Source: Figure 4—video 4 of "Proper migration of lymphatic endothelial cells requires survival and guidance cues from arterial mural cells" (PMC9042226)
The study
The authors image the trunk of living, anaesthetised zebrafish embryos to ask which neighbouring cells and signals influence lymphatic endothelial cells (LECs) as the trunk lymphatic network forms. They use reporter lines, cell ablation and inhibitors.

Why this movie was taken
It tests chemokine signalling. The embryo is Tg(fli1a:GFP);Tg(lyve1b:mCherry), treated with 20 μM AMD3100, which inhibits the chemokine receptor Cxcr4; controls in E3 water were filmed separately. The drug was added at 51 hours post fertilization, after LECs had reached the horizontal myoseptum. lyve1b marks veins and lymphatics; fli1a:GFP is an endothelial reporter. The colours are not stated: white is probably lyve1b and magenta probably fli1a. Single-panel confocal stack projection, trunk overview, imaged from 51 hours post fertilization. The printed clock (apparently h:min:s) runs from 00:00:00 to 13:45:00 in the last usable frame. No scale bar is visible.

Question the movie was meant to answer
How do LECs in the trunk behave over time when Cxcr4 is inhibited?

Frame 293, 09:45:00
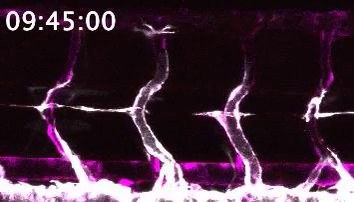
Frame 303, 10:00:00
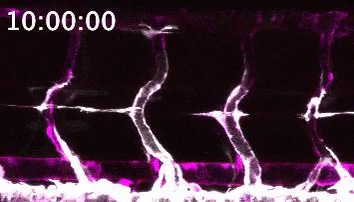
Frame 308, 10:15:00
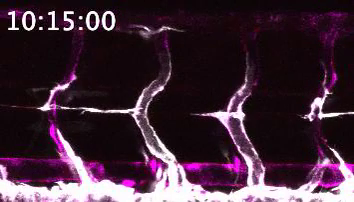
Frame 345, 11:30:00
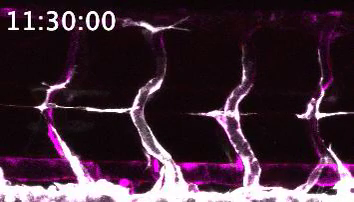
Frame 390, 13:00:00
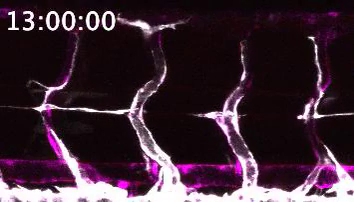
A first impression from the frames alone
A lyve1b-positive process grows ventrally along an arterial stub and persists to the end. Seen: a thin process hangs from the venous wall by about 9:45. It is clear at 10:15, longer by 11:00, has a small forked foot around 12:00-12:30, and by 13:45 runs beside the stub down to aorta/vein level. The notes record it only at 10:15, as a possible loose wall end. It is the most sustained ventral growth here, and it starts well below the myoseptum. Inference: it could be a lymphatic precursor following remnant arterial cells, a venous wall cell, or a new venous-venous connection. If lymphatic, the lack of a ventral route under AMD3100 would apply to myoseptal LECs rather than to all lymphatic cells.

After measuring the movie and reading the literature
Ventral process beside a vein under Cxcr4 inhibitor
In one zebrafish embryo treated with a Cxcr4 blocker, a thin process carrying a vein and lymph-vessel marker grows down beside a vein base over about four hours; it may be an ordinary migrating lymphatic cell, but its identity and origin could not be tested.

What could not be tested comes first. The movie is a projection, without optical sections, prox1, nuclear or arterial label, so neither the identity nor the origin of the process can be established. There is one clear process, at one of two veins in one treated embryo.

Lymphatic cells of the zebrafish trunk gather at the horizontal myoseptum and then travel up or down, mainly along arteries, to build the dorsal vessel and the thoracic duct. The source paper blocks Cxcr4 with AMD3100 and reports shorter migration. The first reader saw a lyve1b-positive process growing downward at a vein base and asked whether it was a lymphatic route starting below the myoseptum.

The growth is seen. The process is absent until 9:15, begins at 9:30-9:45 and lengthens, in steps, to 13:45, when weak patches approach the axial vein. Its tip moves about 20-25 pixels in four hours, or 5-7 um/h on an inferred scale. That is at or above the upper end of the paper's AMD3100 velocities, which does not favour a slowed lymphatic front, though a thin tip is a different measure. Gross drift and brightness do not explain it. Automatic tracking failed late, so the last hour is less secure.

Where it starts is unresolved. At about 17 of 18 time points its top touches the vein wall, beside a bright wall segment. At 10:15 alone, perhaps because the imaged depth shifted, it stands clear and its top fades out. The other vein has a paler, greener strand beside its own magenta stub; it lengthens from about 5 h and fades upward. This may be a cell entering from outside the imaged depth beside an opposite-side artery: inference.

The control gives mixed evidence. One lymphatic cell beside an artery makes a similar ventral process with a branched foot, but neither of the two clear control veins shows a persistent match. No drug effect can be claimed. The paper's 5-day AMD3100 image has thoracic-duct segments and ventral strands beside intersegmental vessels, so ventral structures do form in that embryo under the drug.

I favour an ordinary lymphatic process (about 0.45) over a sprout from the vein wall (0.3), a venous connection (0.18) or a revealed fold (0.07). A new route that bypasses the myoseptum remains possible (0.1). The nearest opened paper is the source itself; only the timing and site of one process are left as new.

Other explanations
(1) Sprout or LEC leaving the vISV wall (about 0.3). For: abutting top at nearly all time points; a bright wall segment at rows 147-152 from about 6 h, where the process emerges; a small flared spur there at 5:30. Against: gap and fading top at 10:15, one time point. (2) Venous protrusion or venous-venous connection to the PCV (about 0.18). For: vISV bases carry several lyve1b+ legs that change in treated and control embryos. Against: no lumen or firm connection seen by 13:45. (3) Fold or pre-existing leg revealed by movement or focus (about 0.07). For: the depth range does seem to change at 10:15, so focus can alter first visibility. Against: the tip advances in steps without receding over about 18 time points, with small drift. Stub: arterial remnant or contralateral aISV base; a projection cannot separate them.

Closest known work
Nearest opened: PMC9042226 (source): same drug, reporter and LEC migration; thoracic-duct segments present at 5 dpf under AMD3100. Left as new: only the timing and site of one process at one vISV base. PMC8205915 (opened, passages): PLs migrate ventrally from the myoseptum to form the thoracic duct; secondary sprouts become vISV or PL; no Cxcr4 inhibition or vISV-base process in the passages read. PMC6737902 (opened, passages): the arterial root regresses in vISVs and sprouts detach to form PLs at aISVs; could explain a stub, not this late ventral growth. PMC6294260 (abstract only): upstream migration of venous cells in remodelling ISVs. Cha et al. 2012 and Bussmann et al. 2010: not opened, known only through the source text.

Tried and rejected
Gain or gross drift as the cause: rejected. Fold: made unlikely, not excluded. Cell body sliding down the wall just before 9:30: not seen; the kymograph shows only an earlier dorsal lengthening. Automatic tracking: failed at late points and was threshold-dependent. Wall-cell division at about 5:30: suggestive in checks, no nuclear marker, not claimed. Matching process at control vISVs: not found as a persistent structure; the middle vISV has a changing thin strand and legs. Movies that could not test the site: fig4-video3, fig4-video8, fig5-video3.

